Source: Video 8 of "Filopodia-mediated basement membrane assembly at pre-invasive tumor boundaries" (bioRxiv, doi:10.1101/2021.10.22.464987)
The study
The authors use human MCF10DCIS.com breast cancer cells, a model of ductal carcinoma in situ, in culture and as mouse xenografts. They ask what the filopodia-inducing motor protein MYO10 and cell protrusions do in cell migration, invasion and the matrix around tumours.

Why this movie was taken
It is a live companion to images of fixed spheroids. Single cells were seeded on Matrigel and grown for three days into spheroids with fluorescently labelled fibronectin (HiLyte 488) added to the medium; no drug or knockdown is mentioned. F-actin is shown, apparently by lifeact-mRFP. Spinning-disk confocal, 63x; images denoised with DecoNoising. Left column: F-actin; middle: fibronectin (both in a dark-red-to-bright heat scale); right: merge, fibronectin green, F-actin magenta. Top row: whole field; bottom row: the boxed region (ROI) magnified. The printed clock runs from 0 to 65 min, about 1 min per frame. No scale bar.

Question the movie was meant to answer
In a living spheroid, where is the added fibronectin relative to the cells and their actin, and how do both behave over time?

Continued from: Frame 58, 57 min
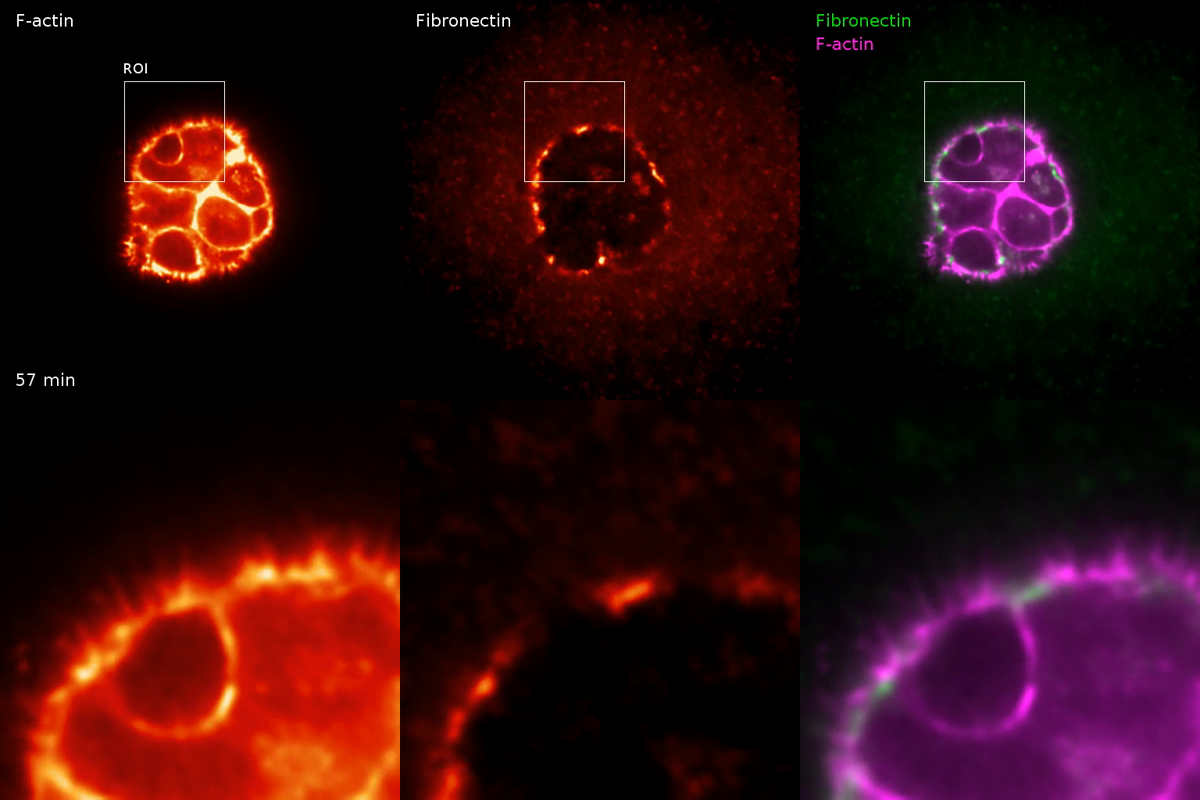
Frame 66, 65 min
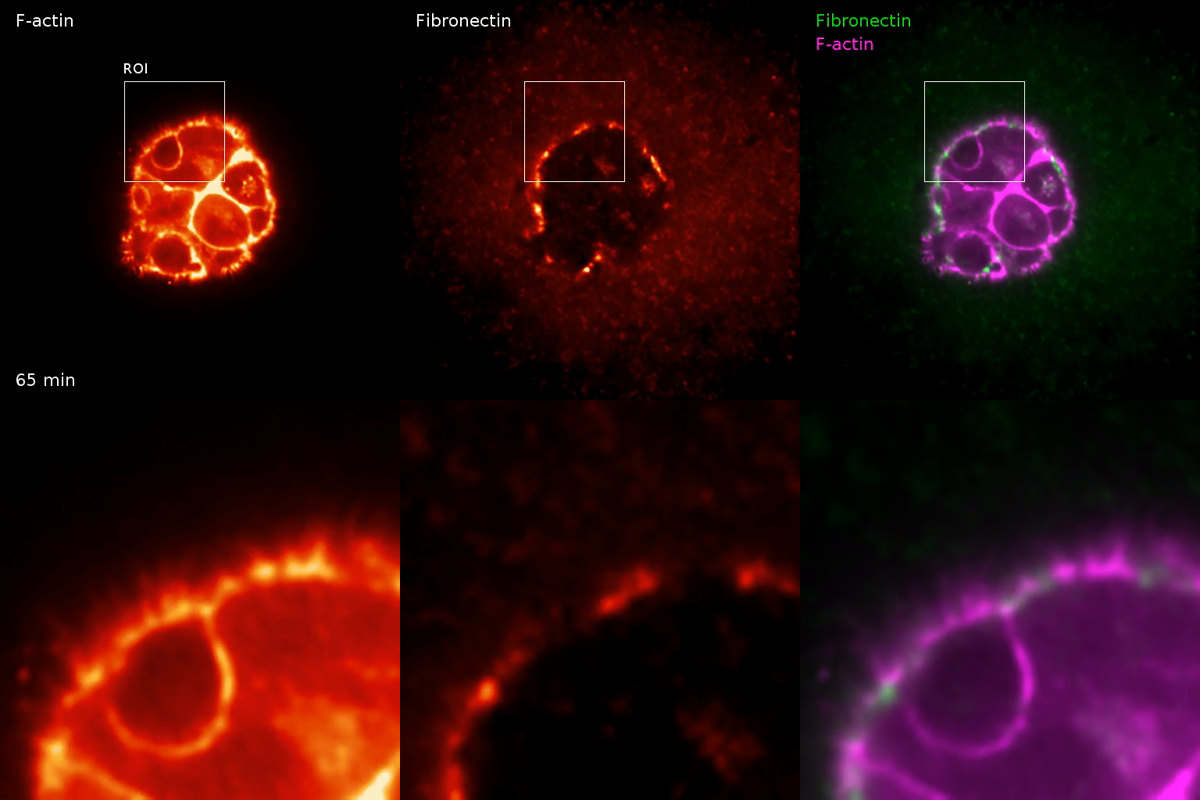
The upper left cell evens out the actin along its right-hand border and keeps its rounded base, tapering slightly toward the surface. The bright stretch low on that border spreads upward from about 60 min and is fairly uniform by 65 min, probably as contractile actin redistributes without a large change in cell shape. A neighbouring border becomes clear at the left flank, through cell movement or a shift of the section.

The fibronectin row stays near the surface, dimmer and more beaded, while the patch beside it becomes more distinct. Spikes keep changing without detectable fibronectin along them. In the deeper cell, the fibronectin cluster brightens again within the same diffuse F-actin-channel signal, so its earlier dimming was not lasting loss; this fits a mobile endocytic pool.

Over the hour, cell contacts repeatedly changed position beneath a longer-lived, deformable peripheral fibronectin layer. Because gel specks passed through focus one after another while fixed sideways, part of that change is the section cutting new depths. The movie supports surface retention and probable uptake, but does not show MYO10's role or how the layer first formed.

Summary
The spheroid's cell contacts change position beneath a discontinuous, longer-lived layer of fibronectin. At 0 min, fibronectin patches already line the actin-rich outer cortex, at the bases of short, filopodia-like spikes. In other cells, integrins and actomyosin tension assemble such fibronectin; here the layer formed before filming.

From 6 to 22 min, cell borders slide, merge and draw inward, probably under actomyosin tension, while the upper fibronectin row largely keeps its place. The upper left cell rounds by 31 min and then keeps a compact outline that shrinks by about a quarter by 57 min, as its actin shifts between its inner pole and the surface. Gel specks pass in and out of focus throughout without moving sideways, so the section depth changes and accounts for some of this.

The fibronectin layer is not rigid. Part of it condenses by about 22 and again at 38-39 min, then spreads each time, and by 65 min the row is dimmer, tilted and beaded. Spikes change within minutes. Fibronectin puncta inside cells move, fade and reappear, fitting an endocytic pool.

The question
Partly answered. Added fibronectin collects mainly in patches at the cell-matrix surface, along the actin cortex and spike bases, with a smaller, probably endocytic pool inside cells (0, 48 and 65 min). No fibronectin is detectable along the protruding spikes. Actin changes faster: contacts and spikes rearrange while the upper row largely persists (0, 12 and 31 min), although the row deforms later (65 min). The location is clear. The dynamics are less so, because a single optical section whose depth changes during filming cannot separate real movement from new depths. The movie does not show how the layer formed, whether it is fibrillar, or whether MYO10 or integrins are involved.

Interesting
1. Cell contacts slide past fibronectin patches that largely stay in place: one contact crosses a patch at 12-17 min, and a border at the lower left travels about 40° around the rim over the hour. Cells may move, perhaps even rotate, within a matrix shell, but contacts elsewhere hold still, and tilted borders can appear to slide as section depth changes. Moderately sure of the sliding, unsure of rotation. Test: 3D imaging with labelled nuclei and gel beads.

2. Internal fibronectin overlaps diffuse F-actin-channel signal that persists when the fibronectin dims (57 min). Bleed-through is unlikely, since a much brighter surface patch lacks matching F-actin signal at 17 min. These could be actin-coated endosomes, or lysosomes retaining lifeact-mRFP. Fairly sure of the overlap, unsure of its identity. Test: Rab7 or LAMP1 markers, an independent actin label, and endocytosis inhibition.

3. Several cells look rounder by 48-65 min, the thick central actin junction has shifted off-centre, and spike tufts become prominent at the lower surface. This could reflect rising cortical tension, weaker adhesion, light stress or the changing section depth. Low confidence in the cause. Test: z-stacks at lower light dose, with myosin and E-cadherin reporters and ROCK inhibition.

